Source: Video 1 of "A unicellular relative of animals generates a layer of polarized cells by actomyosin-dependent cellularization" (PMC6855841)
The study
S. arctica is a unicellular relative of animals that forms coenocytes, single cells with many nuclei. The authors use imaging, gene expression profiling and inhibitors to study cellularization, the division of a coenocyte into individual cells.

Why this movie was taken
It is part of the basic description of synchronized cultures under long-term live imaging. A saturated culture was diluted 300-fold into fresh marine broth at time zero and kept at 12°C in an uncovered chamber slide. The cells are untreated and no dye or fluorescent marker is mentioned. The caption says an epifluorescence microscope was used, but the frames are a single greyscale panel that looks like transmitted light (20x air objective). Frames are 20 min apart, played at 7 per second. The clock (top left) starts at 00:00 and reads 11:00 at the end; with about 214 distinct frames this fits about 71 h, so the hours seem to restart after 60. Scale bar 50 µm.

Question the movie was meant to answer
How do the size and appearance of individual cells change over the culture period, and how similar is the timing between cells?

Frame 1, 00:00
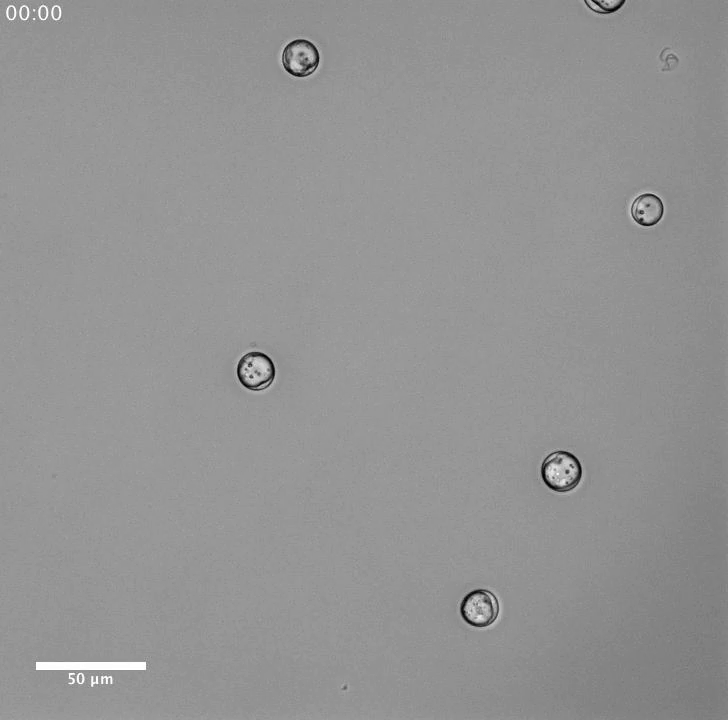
These are single cells of *Sphaeroforma arctica*, each a walled sphere of cytoplasm that can become a coenocyte. In this species, nuclei are known to divide repeatedly without cytokinesis, so one cell grows while its nuclei multiply in shared cytoplasm. The plasma membrane later folds inward from the periphery, partitioning the nuclei into separate cells, which are released when the parental wall opens. Work on this organism ties that partitioning to an actomyosin network. The movie has no nuclear, membrane or actin marker, so it can follow growth, internal texture and release, and show whether separate cells reach each step together.

At 00:00 the cells have just been moved from a saturated culture into fresh medium, which should lift nutrient limitation and start a new growth cycle from a similar starting point. They are small, about 14 to 18 µm across, sparse and not touching, so each can be followed individually. A crescent-shaped gap in several cells suggests that the cytoplasm does not fill the wall everywhere, though a large peripheral vacuole could look similar. The scattered dark inclusions are probably lipid droplets or other reserves. No internal partitions are visible, and the nuclear number cannot be read here. The cells already differ slightly in size and granularity, which may matter for their later timing.

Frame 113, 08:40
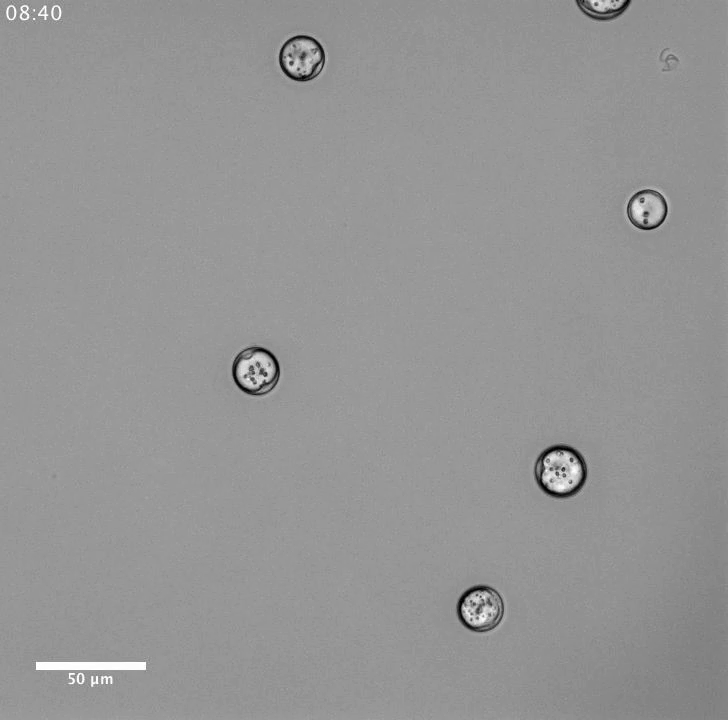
The cells have left the saturated state and are growing without dividing, adding cytoplasm and wall surface as single coenocytes. All five fully visible cells widen by about 20 to 30%, from roughly 15–18 to 18–23 µm. If they are spheres, each has about doubled its volume in under nine hours. Growth is gradual, with no long lag after dilution, and proportional growth is similar, so the smallest cell remains smallest and the largest remains largest.

The wall must be extending as fast as the contents swell, because every outline stays round. Water uptake could contribute, but sustained enlargement in fresh medium probably reflects mainly biosynthesis. Dark inclusions shift between frames and become more distinct in several cells, perhaps as reserves are made or rearranged. The crescents also change shape and position, which slightly favours peripheral vacuoles over a fixed gap under the wall, though cell rotation could contribute. Nuclei may have begun dividing, since other work on this species finds rounds roughly every 11–12 h, but none can be counted here. No partitioning or release is visible.

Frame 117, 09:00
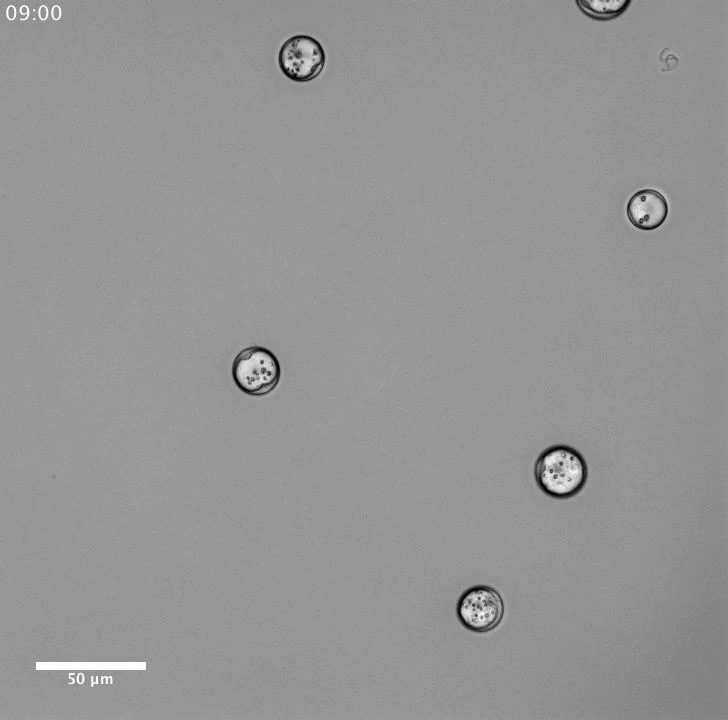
The cells are still in coenocytic growth, with no visible step toward partitioning or release. All five fully visible cells widen very slightly together, by about 0.15 µm in these 20 minutes, which is close to the average pace since dilution. Growth therefore continues without a pause, and the wall is still extending.

The interior is more mobile than the outline. The dark inclusions rearrange within this one interval: in the smallest cell the two lower inclusions swing round each other near the rim while the upper one hardly moves, and the tight central cluster in the mid-field cell loosens and shifts. That cell's two crescents stay in nearly the same places, so its inclusions move relative to the periphery, which argues against whole-cell rotation here. They probably lie in fluid cytoplasm or in a large vacuole. Diffusion, streaming or cytoskeletal transport could each move them, and 20-minute sampling cannot tell these apart. Free mixing fits a shared, undivided interior, but nuclear number remains unreadable.

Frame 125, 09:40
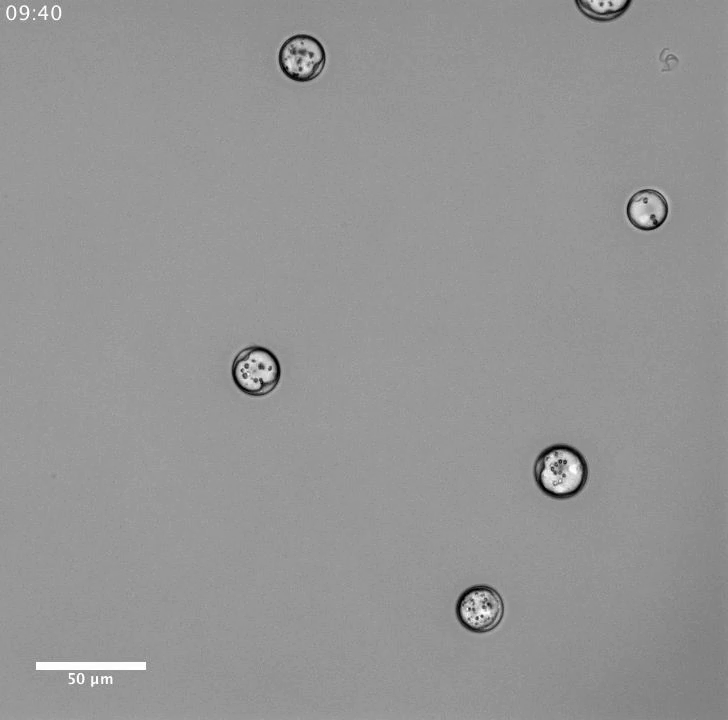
The coenocytes are still in their growth phase, and the boundary between the peripheral layer and the clear interior is now reshaping. Diameters creep up by about 0.3–0.5 µm in all five cells, the pace expected for steady growth over 40 minutes. In the mid-field cell, the lower crescent draws into a sharp cusp pointing inward, with a dark inclusion at its tip, and in the largest cell the crescent opposite its bright side bulges further in, giving the interior a notched outline.

This lobed, mobile boundary makes me revise the earlier preference for peripheral vacuoles: the crescents could equally be cytoplasm thickened around a large, clear, vacuole-like interior. That is a guess from the shape; one description of this species under similar culture reports no large vacuoles in most cells (PMC6013282), though nuclei are known to sit at the cortex (PMC13710129). If the clear interior is a vacuole, drifting inclusions may lie in or against it, and their mixing says little about whether the cytoplasm is undivided. They still rearrange, gathering centrally in the largest cell; in the smallest, the lower inclusions cross to the opposite side by 09:20 and stay there.

The cusp is isolated, without a regular series of infoldings, so it is probably not the start of partitioning.

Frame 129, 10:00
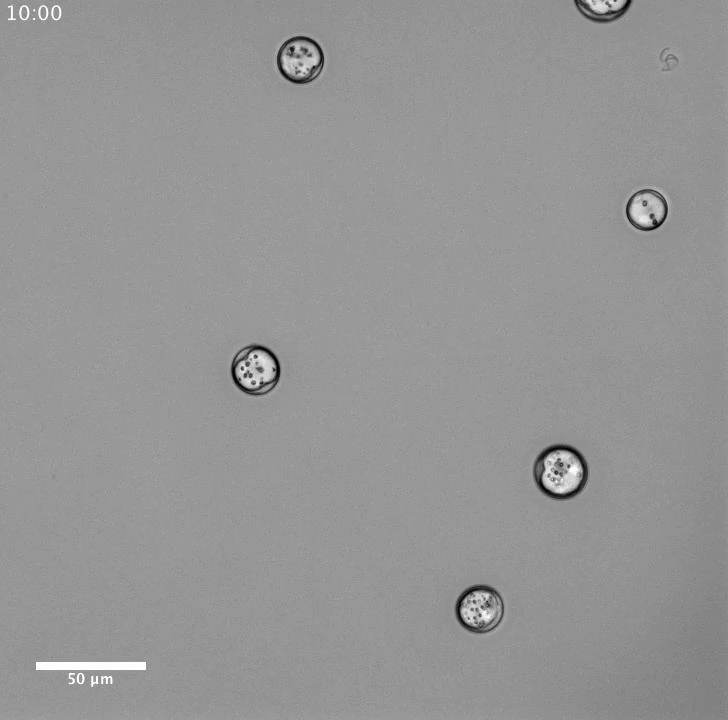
The coenocytes are still growing undivided, and their internal boundary proves to be fluid rather than a structure being built. In the mid-field cell, the sharp cusp has relaxed within 20 minutes into a smoother crescent with only a blunt corner, while the opposite crescent persists. An infolding that was starting to partition the cell should deepen and be joined by others, so this reversal strengthens the view that the cusp was not early cellularization. It was probably a brief fold or strand of cytoplasm at the edge of the clear interior, perhaps deformed by the inclusion beside it, though a small tilt of the cell could also hide it.

The reshaping is local to each cell: the largest keeps its inward bulge and central cluster of inclusions, while the lowest shows a broader crescent on one side. Inclusions regroup in the mid-field cell but barely move in the smallest, so these movements are not coordinated between cells and say little about synchrony. All five cells gain another 0.1–0.2 µm in diameter, so enlargement, unlike the reshaping, runs in parallel.

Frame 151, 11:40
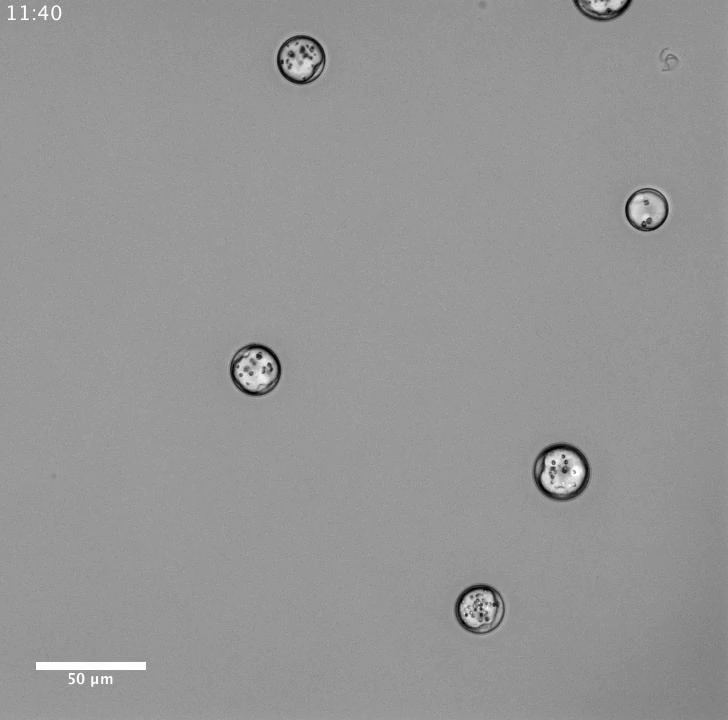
The coenocytes are still enlarging without dividing: over 100 minutes all five fully visible cells widen, by about 0.7 µm in most and 1.1 µm in the largest. That matches the earlier average of just under 0.5 µm per hour, so growth has been steady, with no pause. Volume rises by roughly a tenth to a seventh, with wall expansion keeping pace in every cell.

Peripheral lobes keep their general positions while their inner edges reshape: the top cell's lower lobe bulges further inward, and the largest cell keeps its side bulge. Inclusions meanwhile regroup; in the smallest cell they shift along the rim by 10:40, then largely stay. This combination fits a persistent, deformable cytoplasmic layer around a vacuole-like interior better than whole-cell rotation. Nuclear division may be under way around now, since other work finds rounds every 11–12 h (PMC6013282), but nothing here reports it, and no regular infolding or release appears.

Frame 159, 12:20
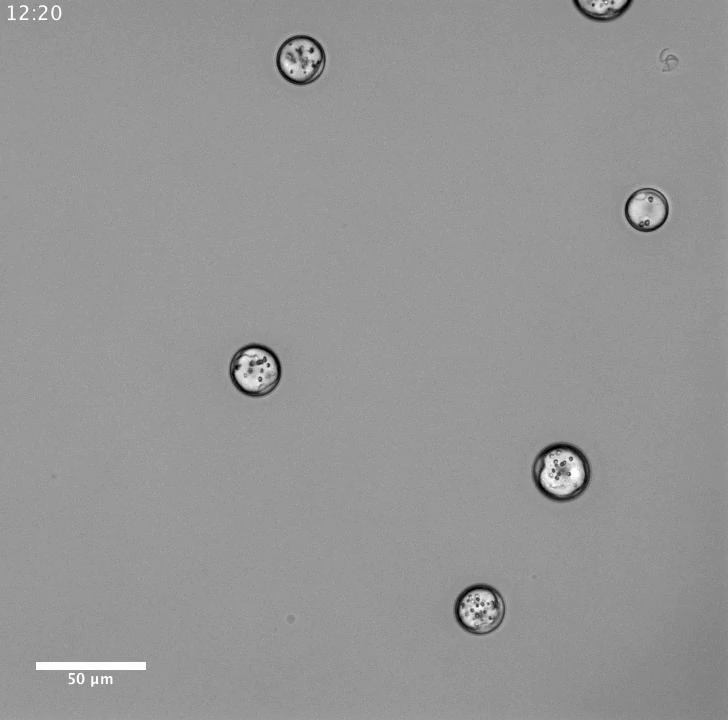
The coenocytes remain in undivided growth, and their peripheral lobes are again being remodelled without leading to partitioning. Diameters rise by about 0.3–0.5 µm in all five cells over 40 minutes, the same steady pace as before.

In the top cell, the lower lobe still notches the clear interior at 12:00, then flattens into a thin, smooth crescent by 12:20. The lowest cell's broad side crescent also narrows as its inclusions spread out. The largest cell, in contrast, keeps its side bulge while inclusions gather near its centre. Lobes that retract are unlikely to be cleavage furrows; cytoplasm is probably redistributing around a vacuole, though a slight tilt could also make a lobe look thinner.

The smallest cell again shows how separable these movements are: its upper inclusion shifts a little while the lower group stays near the rim. Fine curved lines inside this cell and the mid-field cell may be cytoplasmic strands or vacuole edges, but they do not form the regular infoldings expected of cellularization.

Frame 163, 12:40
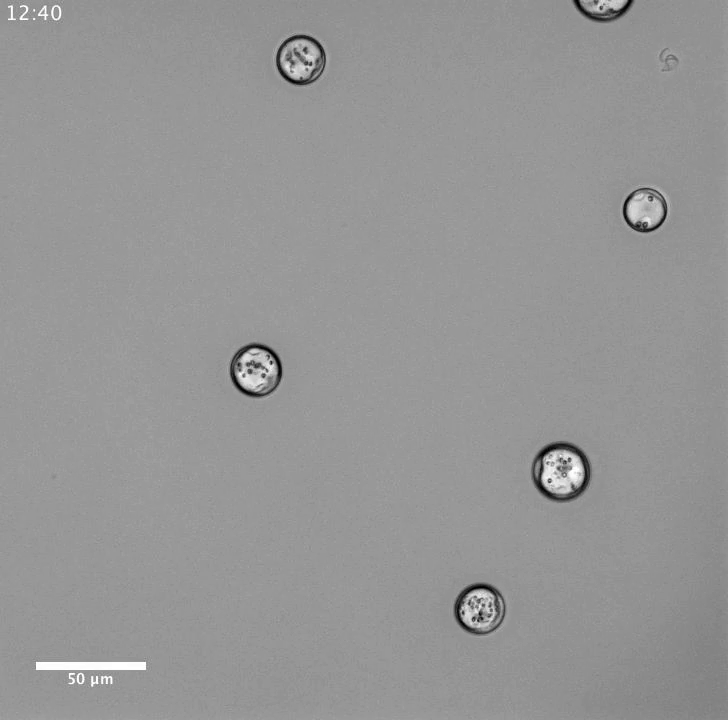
The coenocytes are still in undivided growth, and the peripheral lobes that thinned by 12:20 are already returning. In the lowest cell, the side crescent widens again and its inclusions draw back from that side into a tighter group; in the top cell, the lower lobe again notches the clear interior. The flattening described last time was therefore a passing fluctuation, not lasting retraction.

The largest cell keeps its side lobe, but the lobe's inner edge is straighter while its central inclusion cluster loosens. The mid-field cell's inclusions regroup into a loose band. Such back-and-forth remodelling probably reflects cytoplasm shifting around a vacuole, though slight rocking of a cell could also bring a lobe in and out of profile. Cleavage furrows would be expected to progress instead. Beneath these fluctuations every cell widens by about 0.15–0.25 µm, so growth is steady while the interior is not.

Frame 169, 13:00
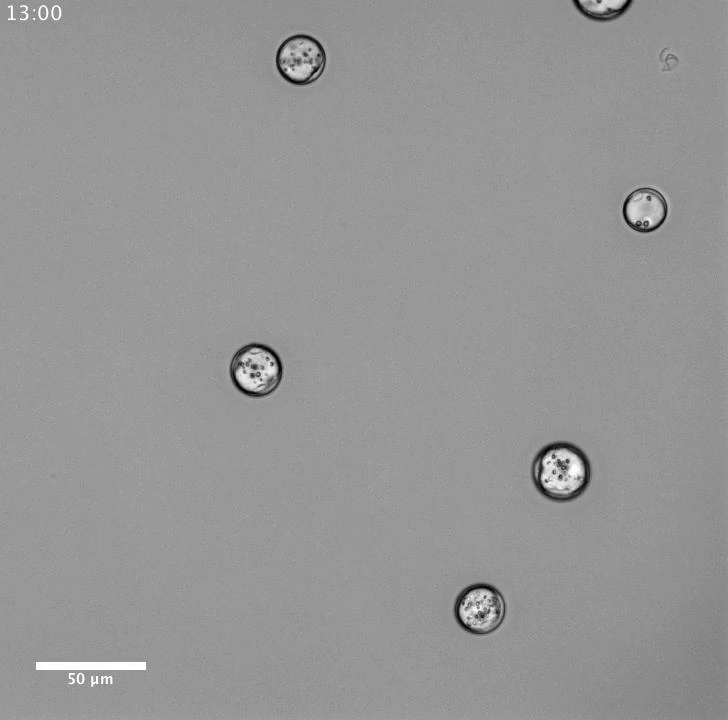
The coenocytes are still in undivided growth, and their cytoplasmic layer keeps fluctuating without moving toward partitioning. The lowest cell's side crescent, which had widened at 12:40, is thin again while its inclusions spread back across the interior. That lobe has now thinned, thickened and thinned within an hour, so the change is reversible, and 20-minute frames are too sparse to tell whether it has a rhythm. The top cell's lower lobe also looks narrower, as its inclusions settle into a loose band across the middle.

The largest cell's side lobe persists, but its inner edge becomes more wavy as the inclusions nearby regroup. The edge is uneven only locally, with no regular furrows around the periphery, so cytoplasm shifting around a vacuole remains the likelier explanation, although slight rocking could contribute. The smallest cell's few inclusions barely move. All five cells widen by a further 0.1–0.2 µm, in line with steady growth.

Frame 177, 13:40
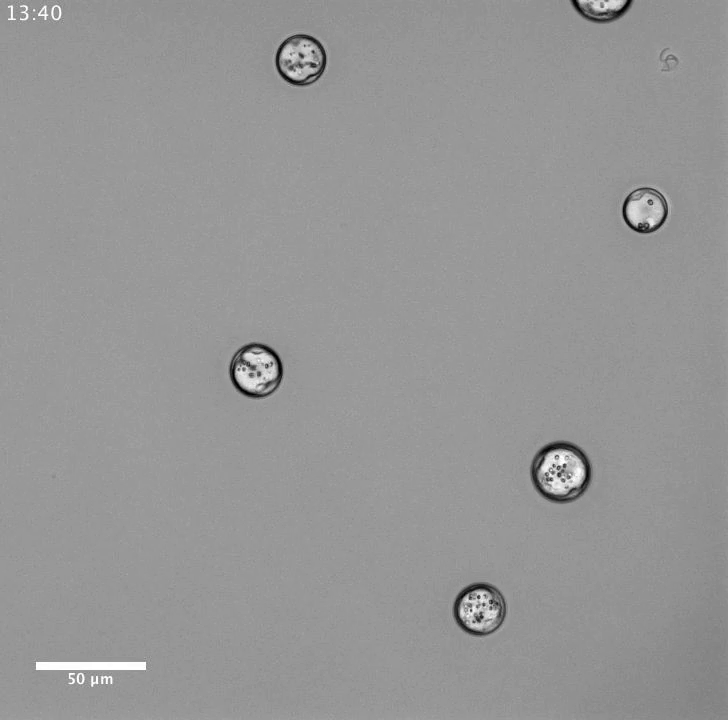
The coenocytes are still in undivided growth, but their cytoplasmic lobes now shift location as well as thickness. In the largest cell, the long-lived side lobe looks less prominent by 13:40, while a distinct bulge appears further round the rim, where 13:20 shows none. Cytoplasm has probably moved around the vacuole, though slight rotation could contribute.

The top cell's lower lobe, narrow at 13:00, again pushes inward with a wavy edge, and the smallest cell shows a clearer lobe near its upper rim. Lobes sharpen in three cells together, but one frame cannot separate coordination from coincidence or a small focus change. Each cell has only one or two isolated lobes, not the regular infoldings expected of partitioning.

Inclusions keep regrouping: the mid-field cell's draw together by 13:20, then spread into a band, while the smallest cell's lower ones crowd together at the rim. Diameters rise by about 0.3–0.5 µm in all five cells over 40 minutes, so growth continues at the same pace throughout.

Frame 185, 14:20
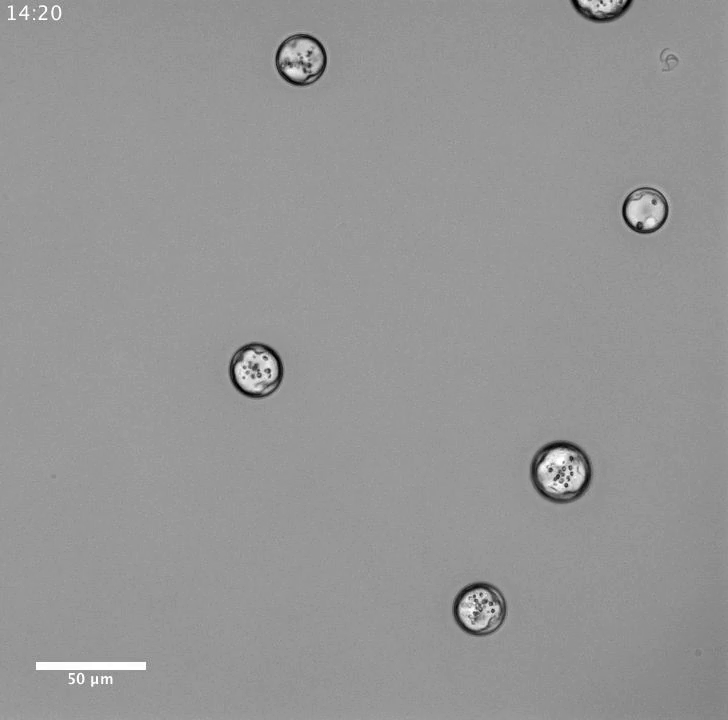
The coenocytes are still in undivided growth, with cytoplasm continuing to shift around the probable vacuole and no step toward partitioning. In the largest cell, the bulge that appeared at 13:40 has flattened by 14:00 and stays low, so that relocation was short-lived too. In the lowest cell, the side crescent thickens by 14:20 and gains an inward lobe as the inclusions, widely spread at 14:00, draw together. The mid-field cell's upper edge becomes more scalloped, but the opposite edge does not match it. Lobes now rise in some cells while falling in another, which weakens the hint of coordination at 13:40.

The smallest cell's crowded inclusions at the rim appear as two at 14:00 and one dark body at 14:20, beside a bright round spot that was already there as a bright patch at 13:40. The two may have fused, as lipid droplets can, but stacking in depth or moving out of focus is equally possible. All five cells gain about 0.3–0.5 µm in diameter, continuing their steady growth.

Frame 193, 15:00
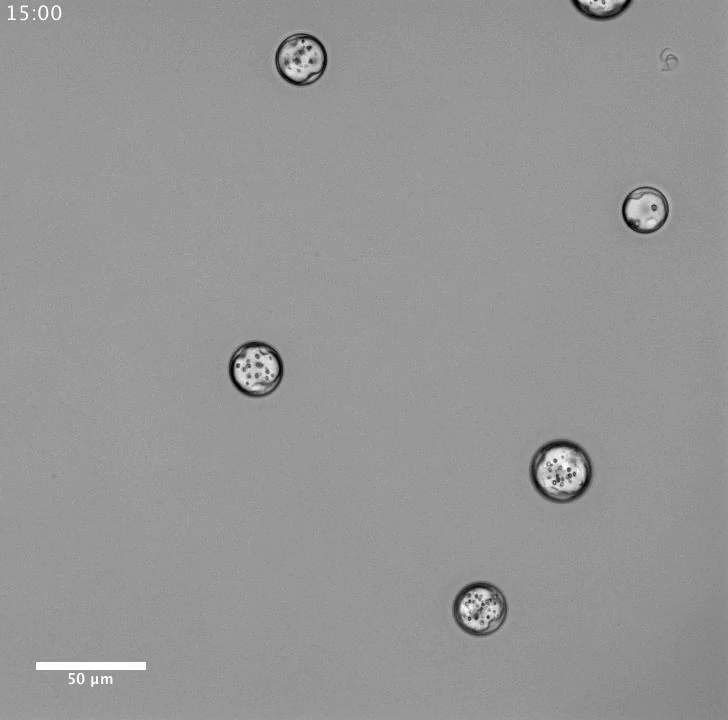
The coenocytes are still in undivided growth, and their cytoplasm keeps shifting back and forth instead of starting to partition. In the lowest cell, the inward lobe seen at 14:20 is flatter at 14:40 and back in nearly the same place by 15:00. In the top cell, the lower lobe pushes further inward over the same 40 minutes. Lobes that return to the same site suggest a local thickening of the cytoplasmic layer that comes and goes, though slight rocking could mimic this.

Inclusions move independently of these edges. The largest cell's cluster tightens by 14:40 and then loosens, while the mid-field cell's spread out. In the smallest cell, the single dark body at the rim looks like a close pair again at 15:00, so overlap in depth now seems likelier than the fusion suggested earlier. The bright spot beside it persists, so it is probably a real vesicle or droplet. Diameters rise by about 0.3–0.5 µm in every cell, as steady growth over 40 minutes would give.

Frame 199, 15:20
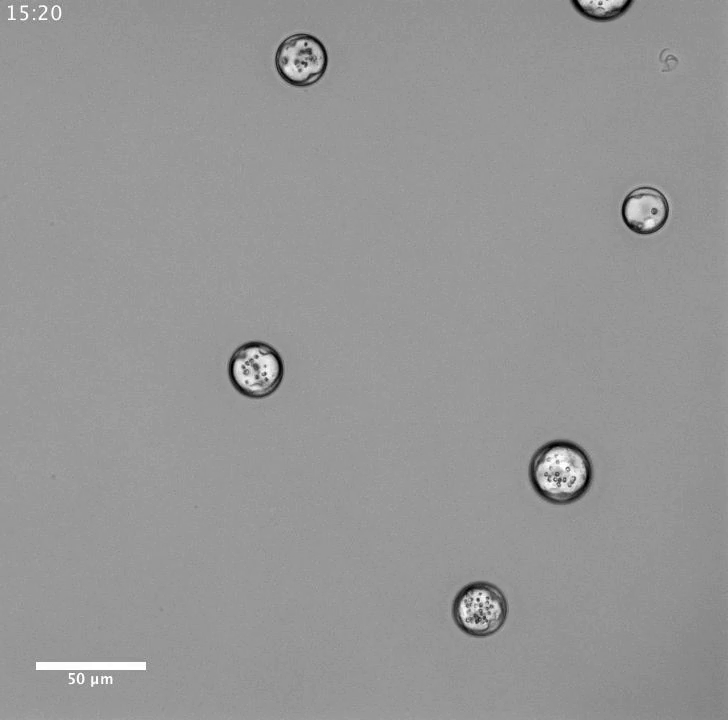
The coenocytes are still undivided, with cytoplasm continuing to redistribute around the probable vacuole. In the lowest cell, the returning inward lobe is now larger and rounder, and the layer beside it has thickened into a second shallow bulge, while the inclusions draw away from that side into a compact group. This pairing recalls 12:40, when that cell's crescent widened as its inclusions pulled in, and suggests that thickening cytoplasm narrows the space they occupy, though slight tilting could produce both changes. Two neighbouring bulges on one side are not the regular infolding expected of partitioning.

The largest cell's inclusions settle mostly into its lower half as a loose band, and the mid-field cell's regroup toward the centre. The smallest cell barely changes, so the remodelling remains uncoordinated.

Growth, in contrast, is shared: every cell widens by about 0.2–0.3 µm in these 20 minutes, and outer diameters of roughly 22 to 29 µm, against 19 to 24 µm at 08:40, show continued enlargement.

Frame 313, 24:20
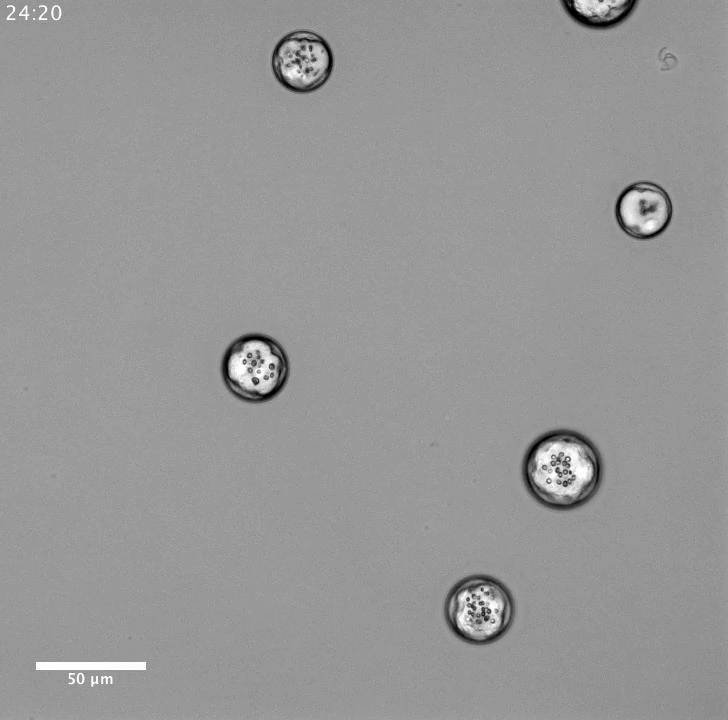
The coenocytes are still growing without dividing: over nine hours all five fully visible cells widen steadily, from about 22–29 to 26–36 µm. If they are spheres, volume doubles in the largest and lowest cells, rises about 1.8-fold in the mid-field and smallest, and only about 1.6-fold in the top cell, giving doubling times of roughly 9 to 14 h. Growth rates are therefore beginning to differ between cells. The range brackets the 11–12 h nuclear cycle reported in other work (PMC6013282), so cytoplasm may roughly keep pace with nuclear number, but that work also finds the nuclear cycle independent of volume growth, and no nuclei can be counted here.

The peripheral layer is becoming more complex. From about 19:40 to 21:20, the largest, mid-field and lowest cells show several shallow scallops around the clear interior, where earlier notes saw one or two lobes. These may be cytoplasm bulging into the vacuole, perhaps with the cortical nuclei known in this species (PMC13710129). They still change shape and do not deepen into partitions, so cellularization is not evident.

The smallest cell's inclusions leave the rim by 18:20 and remain clustered nearer the centre. No cell releases offspring.

